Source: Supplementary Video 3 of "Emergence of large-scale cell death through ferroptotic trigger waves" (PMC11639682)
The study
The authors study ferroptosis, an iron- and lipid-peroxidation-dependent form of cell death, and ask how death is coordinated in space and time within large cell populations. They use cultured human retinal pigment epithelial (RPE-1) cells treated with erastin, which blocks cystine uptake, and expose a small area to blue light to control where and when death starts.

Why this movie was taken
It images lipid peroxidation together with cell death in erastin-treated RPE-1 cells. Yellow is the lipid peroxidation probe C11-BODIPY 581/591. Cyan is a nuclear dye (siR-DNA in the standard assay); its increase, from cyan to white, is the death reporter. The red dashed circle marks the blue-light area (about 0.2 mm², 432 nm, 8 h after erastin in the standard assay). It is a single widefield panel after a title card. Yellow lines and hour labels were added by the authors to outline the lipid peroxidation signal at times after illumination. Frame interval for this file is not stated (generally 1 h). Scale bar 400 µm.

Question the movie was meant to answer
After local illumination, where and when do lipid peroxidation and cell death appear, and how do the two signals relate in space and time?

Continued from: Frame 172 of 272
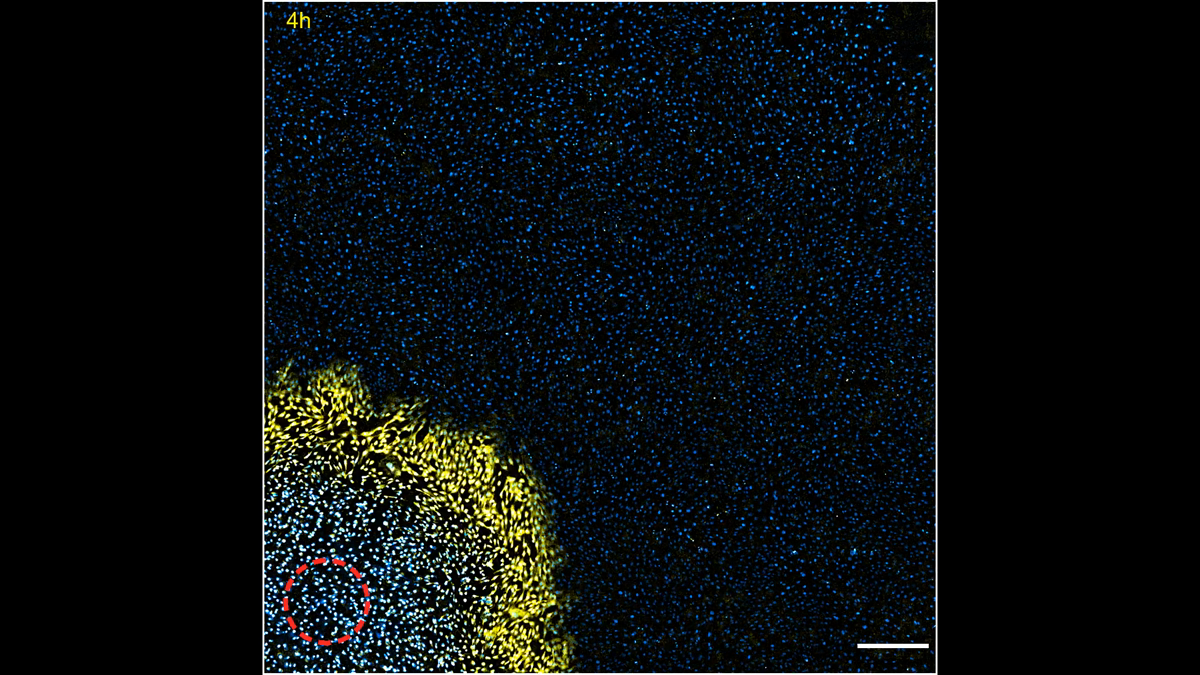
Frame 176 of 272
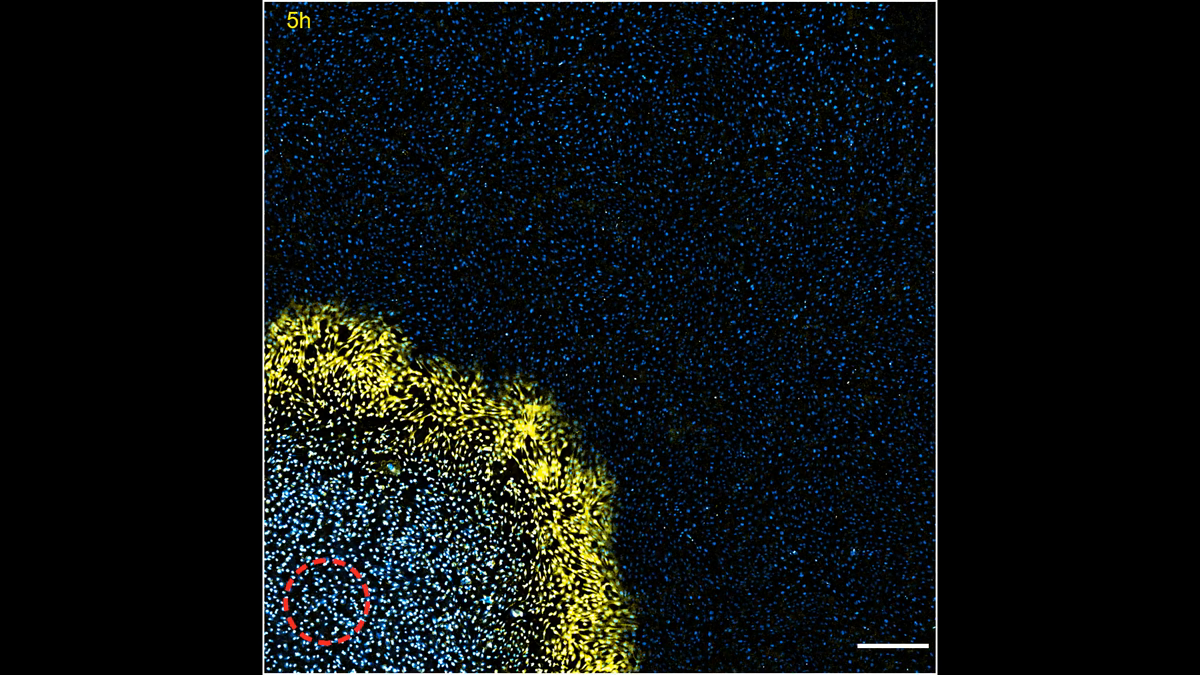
The RPE-1 sheet is still relaying peroxidation at full strength, now far from the light. Between 4 h and 5 h, C11-BODIPY switched on in another 300–390 µm of cells along most of the front, about 5–6.5 µm/min, carrying its edge to roughly 1.7 mm from the patch centre. The signal has not weakened with distance, as expected if each newly oxidised cell renews it.

Part of the earlier notch has caught up, while a narrower section still lags. Cells there were therefore delayed rather than resistant, and oxidised cells in the flanking lobe may have helped ignite them from the side. On the diagonal, elongated oxidised cells converge on intensely labelled knots, probably where they are crowded or overlapping.

Many cells that were strongly oxidised at 4 h are now compact, whitish remnants. Collapse stops somewhat short of the 4 h front, consistent with the 70–90 min delay between oxidation and collapse; siR-DNA, by contrast, is already raised across most of the oxidised band.

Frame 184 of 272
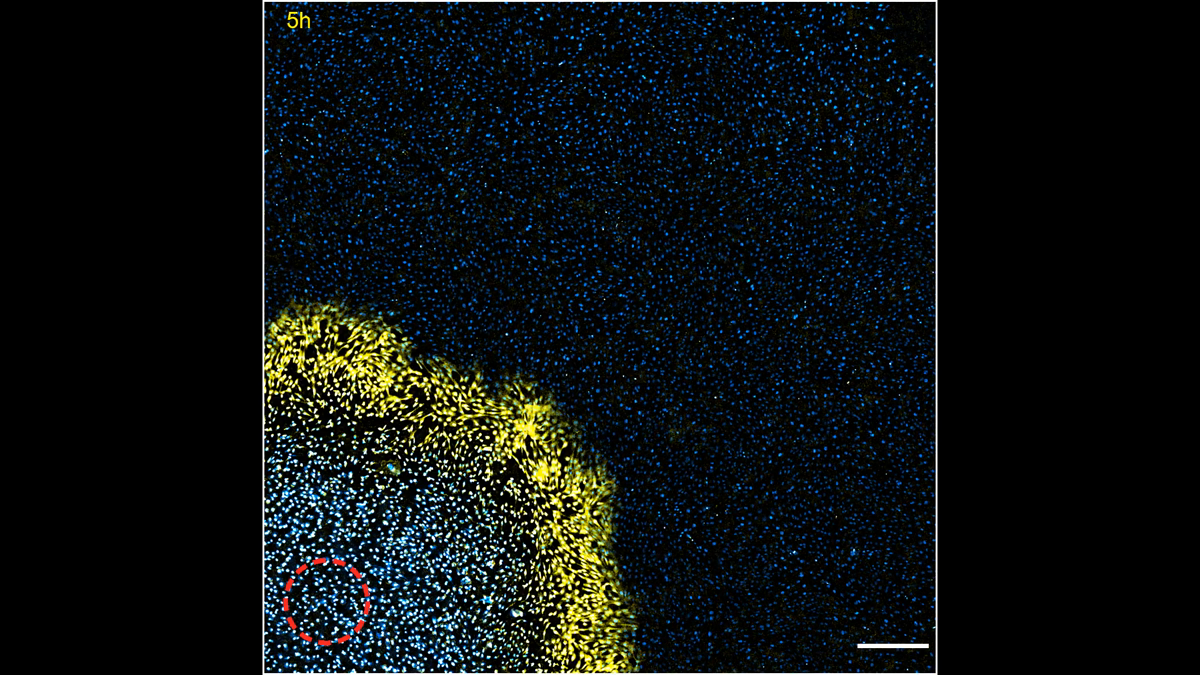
The RPE-1 cells show no new response because the clock still reads 5 h, with the peroxidation front, the collapsed cells and the resting cells all unchanged. This is a held image, and the front has not stalled.

Because the wave passed the inner cells first, distance behind the front stands in for time since ignition. Inside the strongly oxidised band, roughly 300 µm of compact remnants still carry some C11-BODIPY signal along with bright siR-DNA, while those nearer the illuminated patch keep mainly the nuclear signal. At about 5.5 µm/min, that suggests a collapsed cell loses most of its oxidised-probe signal over roughly another hour, probably as membranes break up or release the dye.

No obvious spread-out survivors remain in the dead zone, so few if any cells there seem to have resisted, although single survivors could be missed at this scale.

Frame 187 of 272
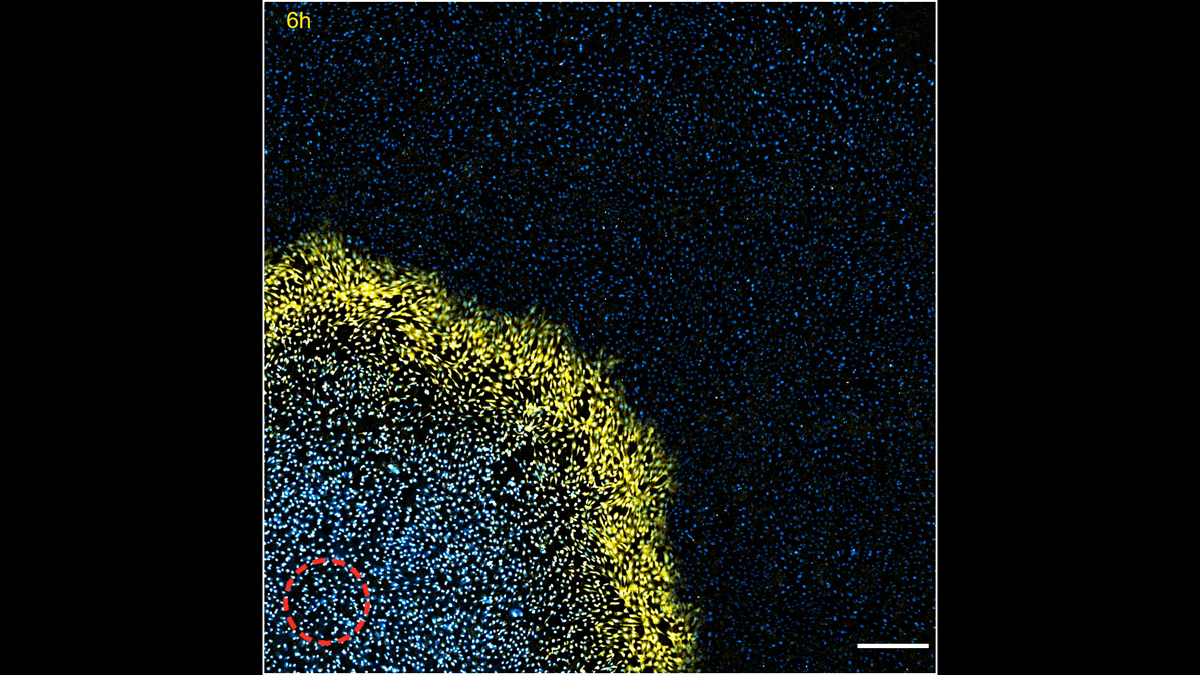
The RPE-1 sheet is relaying lipid peroxidation at the pace of the last two hours, faster than at the start: between 5 h and 6 h, C11-BODIPY switched on in another 330–400 µm of cells along most of the front, about 5.5–6.5 µm/min, reaching roughly 2.0 mm from the patch centre. The first intervals gave about 4 µm/min. Cells ahead have had longer in erastin, so they may sit closer to threshold. A flatter front may also help, because each resting cell then faces more oxidised neighbours.

The deepest part of the lagging notch advanced almost 500 µm and has merged into a broader, shallower dent. This fits ignition from its flanks and rules out a lasting barrier, but that whole stretch still trails the rest of the front by roughly 100 µm or more.

The intensely labelled knots from 5 h are now clusters of compact, whitish remnants. Crowding therefore did not protect those cells, and they collapsed on much the same schedule as their neighbours. Farther in, the zone that has lost most C11-BODIPY but kept siR-DNA has also widened, and no oxidised foci have appeared ahead.

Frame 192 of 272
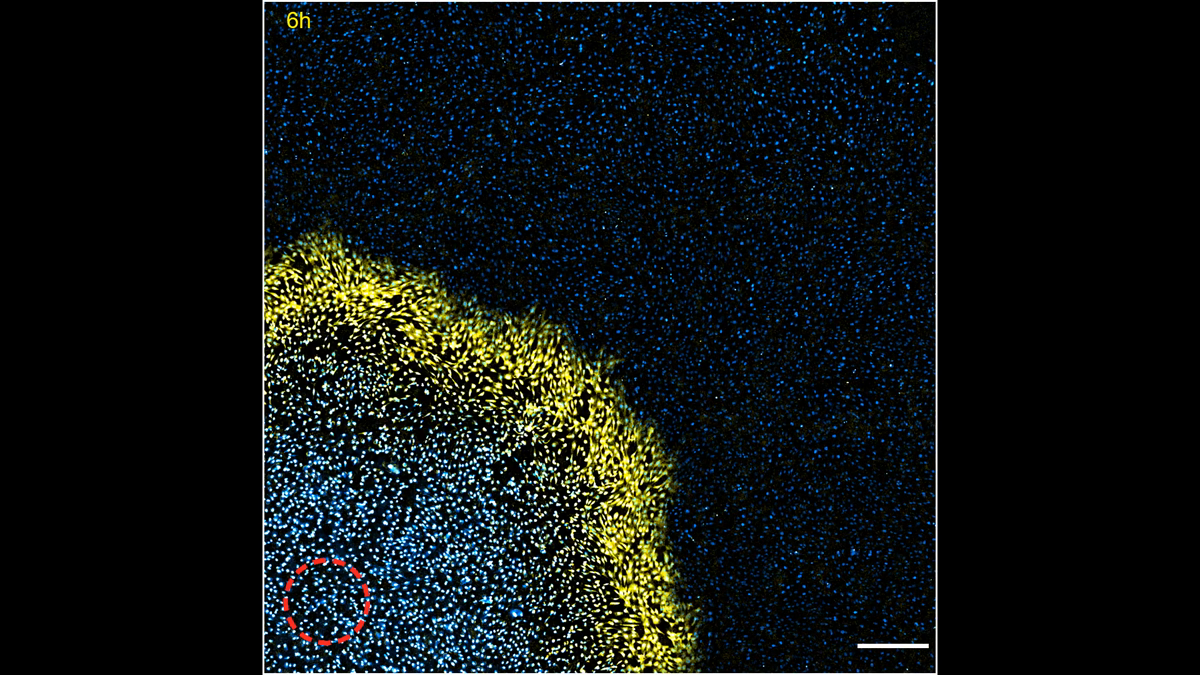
The RPE-1 cells show no new response because the clock still reads 6 h, and the front, the collapsed cells and the resting sheet are all unchanged. This is a held image, so it does not mean the wave has stalled.

It does show how far the system has amplified its trigger. Oxidised or collapsed cells now cover roughly 5 mm² of this field, 25–30 times the illuminated area, so most of the energy for spread must come from the cells' own lipid oxidation.

The wave is also one-way: no second band of C11-BODIPY signal has arisen in or around the patch, where cells collapsed hours ago. Spent cells probably lack the intact membrane needed to ignite again, although loss of the probe could hide weak residual oxidation. Their siR-DNA-bright nuclei still carpet the dead zone, so most remnants have stayed attached rather than washing away.

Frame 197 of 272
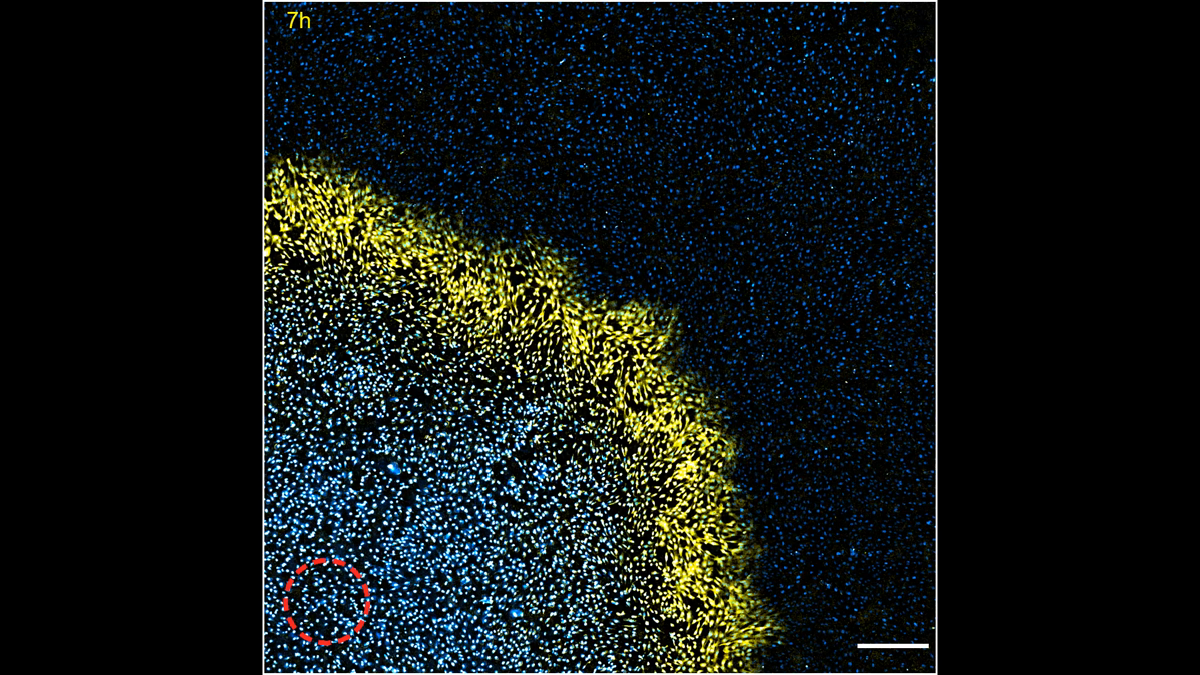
The RPE-1 sheet keeps relaying lipid peroxidation with no sign of exhaustion. Between 6 h and 7 h, C11-BODIPY switched on in another 340–430 µm of cells along most of the front, about 5.5–7 µm/min, carrying it to roughly 2.4 mm from the patch centre. That is much the same as the last three hours and clearly faster than the first two, which could mean cells become more sensitised as erastin exposure lengthens, although the movie does not measure their glutathione.

A small tuft of oxidised cells that led the front on the diagonal has grown into a broad shoulder, while cells just beside it now lag by about 300 µm. The stretch that held the earlier notch has advanced with the rest but still trails its flanks by roughly 180 µm. Local relay speed therefore varies, probably with cell packing or antioxidant reserve, and an early delay can be carried along.

Death follows: many elongated, strongly oxidised cells from 6 h are now compact remnants with whitish nuclei. The oxidised band is still roughly 400–600 µm deep, consistent with a similar delay before collapse.

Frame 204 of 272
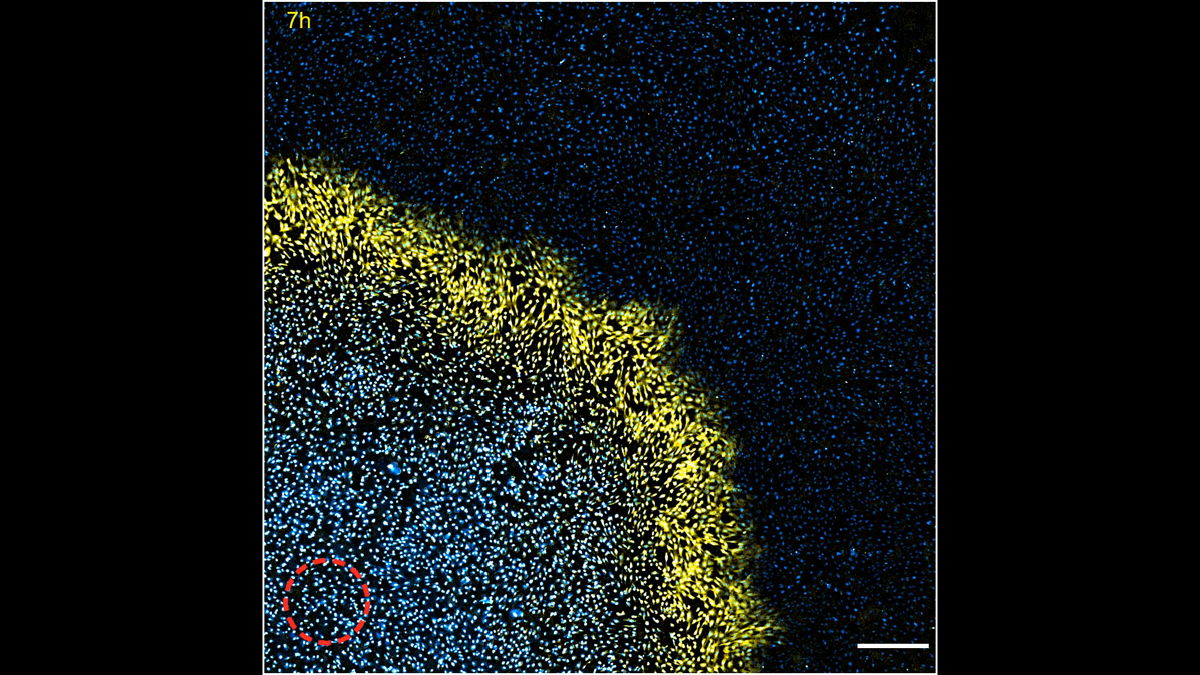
The RPE-1 cells show no new response because the clock still reads 7 h, with the peroxidation front, the dead zone and the resting cells unchanged. This is a held image and does not mean the wave has stalled.

The held image does suggest how abruptly a cell ignites. At the leading edge, C11-BODIPY rises from baseline to near full strength over roughly 130–160 µm, several cell widths. At about 6.5 µm/min, a cell probably crosses that range in about 20–25 min, though widefield blur may widen the fringe. In the same fringe siR-DNA climbs with C11-BODIPY: weakly oxidised cells have nuclei only slightly brighter than resting ones, while strongly oxidised cells have nuclei about 1.7 times brighter. The nuclear response thus starts almost with ignition, long before cells collapse, as expected if self-amplifying radical chains quickly damage membranes once defences fail.

Cells ahead still keep low siR-DNA and baseline C11-BODIPY, after about 15 h of erastin if the standard schedule was used. Cystine starvation has so far primed them without igniting them, so the arriving wave still appears necessary.

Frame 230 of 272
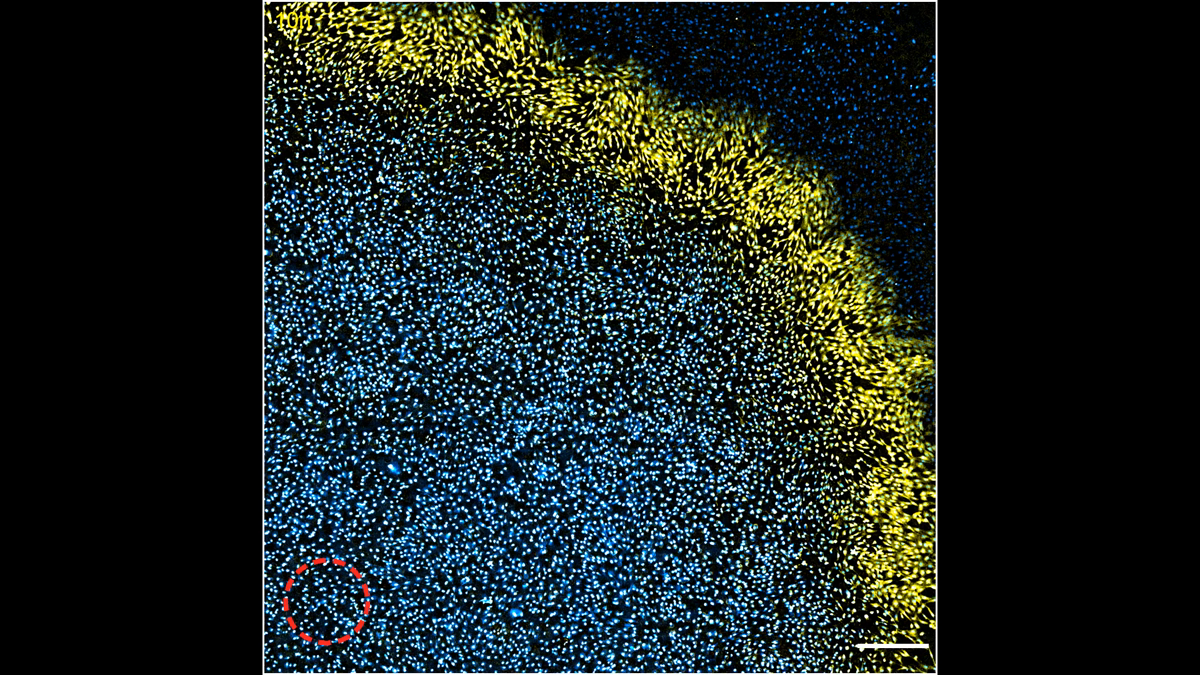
The RPE-1 sheet has relayed peroxidation for three more hours. By 10 h, C11-BODIPY has switched on in cells about 3.7 mm from the patch centre on the diagonal, the front has run off the field on two sides, and resting cells remain only toward the far corner. It gained roughly 360–460 µm each hour, about 6–7.5 µm/min, fastest between 7 h and 8 h. The front is therefore no slower at 3–4 mm than near the patch, and has held a roughly steady, higher pace since about 4 h. That is strong evidence for a self-renewing trigger wave, since simple diffusion would have slowed markedly.

The dent beside the 7 h shoulder had largely filled in by 9 h while smaller irregularities arose elsewhere, again indicating local delay rather than resistance. The broader stretch that fell behind early on still trails by roughly 100–150 µm, keeping pace without fully catching up.

Nearly all cells oxidised at 7 h are now compact remnants with bright siR-DNA nuclei, most having lost C11-BODIPY. Cells ahead still stay at baseline, probably after about 18 h of erastin, so starvation alone has not ignited them. The sparse far corner remains untested.

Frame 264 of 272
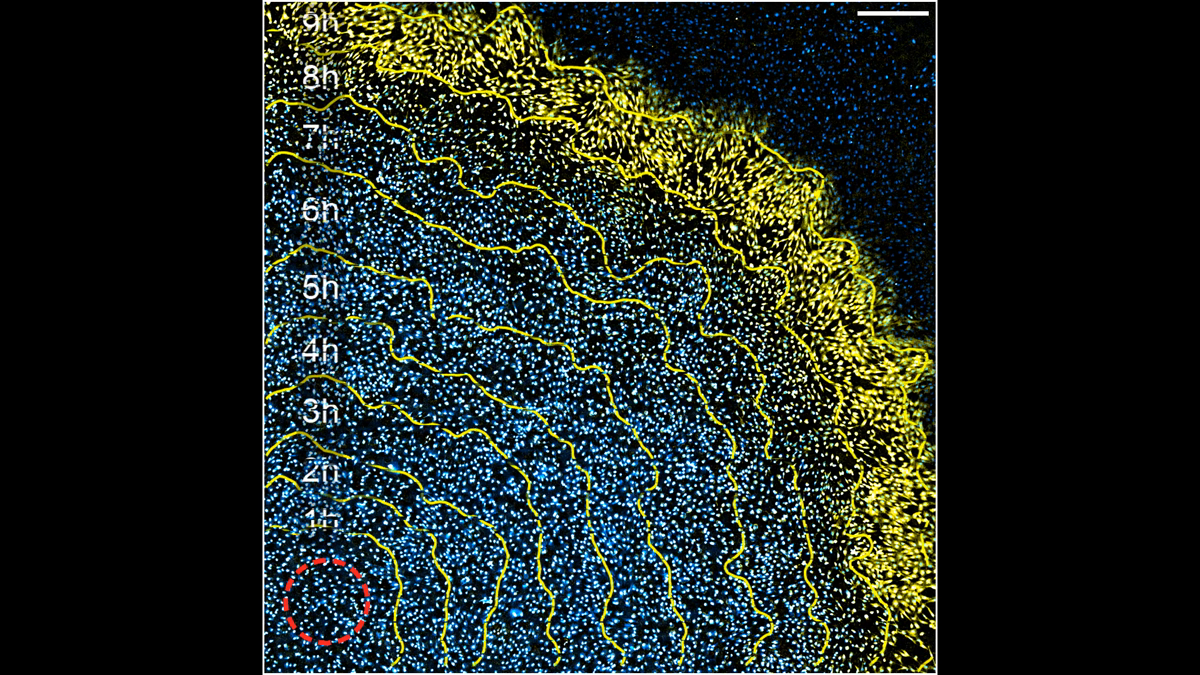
The RPE-1 sheet does not change here: the 10 h image is held while the authors overlay the earlier peroxidation edges, so neither wave nor death has stalled. The outlines form a nested record of when cells in each place ignited. Their spacing is mostly 200–290 µm per hour near the illuminated patch and mostly 300–450 µm farther out, so, despite local variation, the front speeds up early and then holds its pace; a signal diffusing from the patch would have slowed.

Bulges and notches recur but do not deepen steadily, so the outlines stay broadly arc-shaped over more than 3 mm. Sharp dents fill within an hour or two, probably because oxidised neighbours reach lagging cells from several sides, whereas one broad stretch stays 100–200 µm behind from about 3–4 h onward. Local differences in antioxidant reserve or packing may delay cells, but do not stop the relay.

The strongest C11-BODIPY signal lies mainly between the last two outlines, while compact, siR-DNA-bright remnants dominate farther behind. This fits the earlier 70–90 min estimate from oxidation to collapse. Erastin-primed cells ahead remain at baseline.

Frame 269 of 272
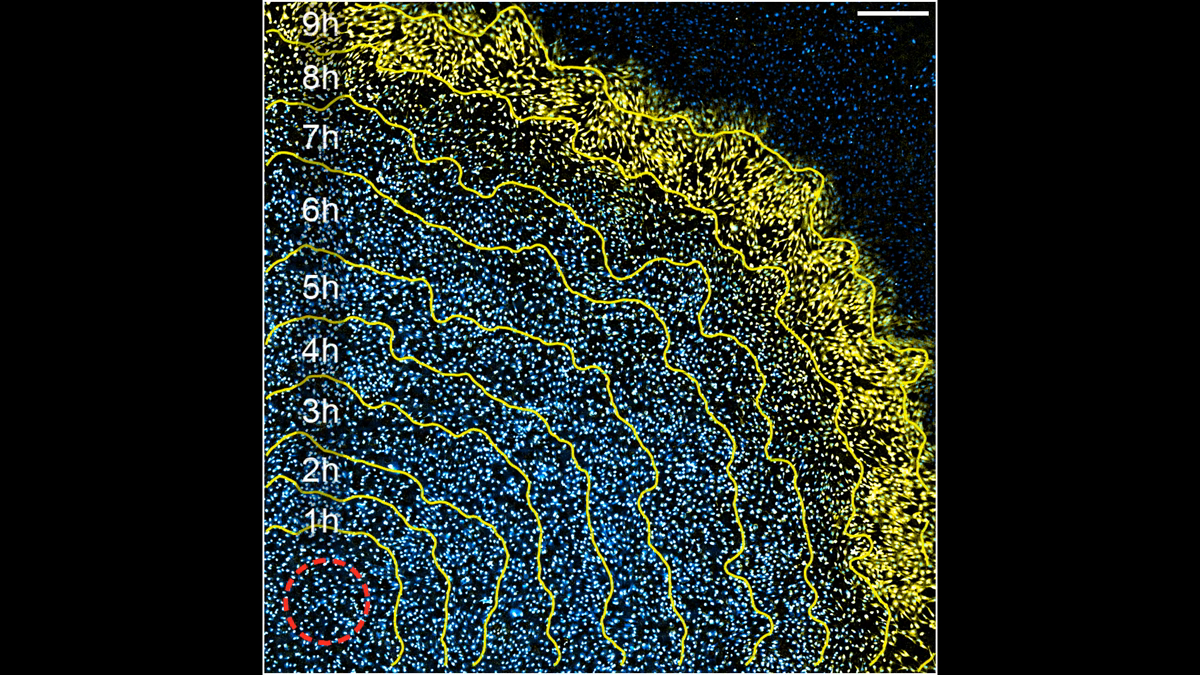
The RPE-1 cells do not change here: the image is still held at 10 h while the authors finish drawing the earlier peroxidation edges, so neither the wave nor death has advanced.

The completed outlines give a long-baseline check on how the population relays damage. Measured from the patch centre along the two perpendicular edges of the field, cells igniting at 1 h lie about 0.4 mm away and those igniting at 9 h about 3.1 mm away. Both paths therefore average roughly 5.6 µm/min despite uneven hourly steps. Diffusive spread scaled from the 1 h edge would have reached only about 1.2 mm by 9 h. Cells must therefore regenerate the trigger as it travels, probably through iron-driven lipid radical chains in glutathione-poor membranes.

What passes between cells remains unidentified: C11-BODIPY shows that lipid oxidation precedes collapse, not which molecule ignites the neighbour.

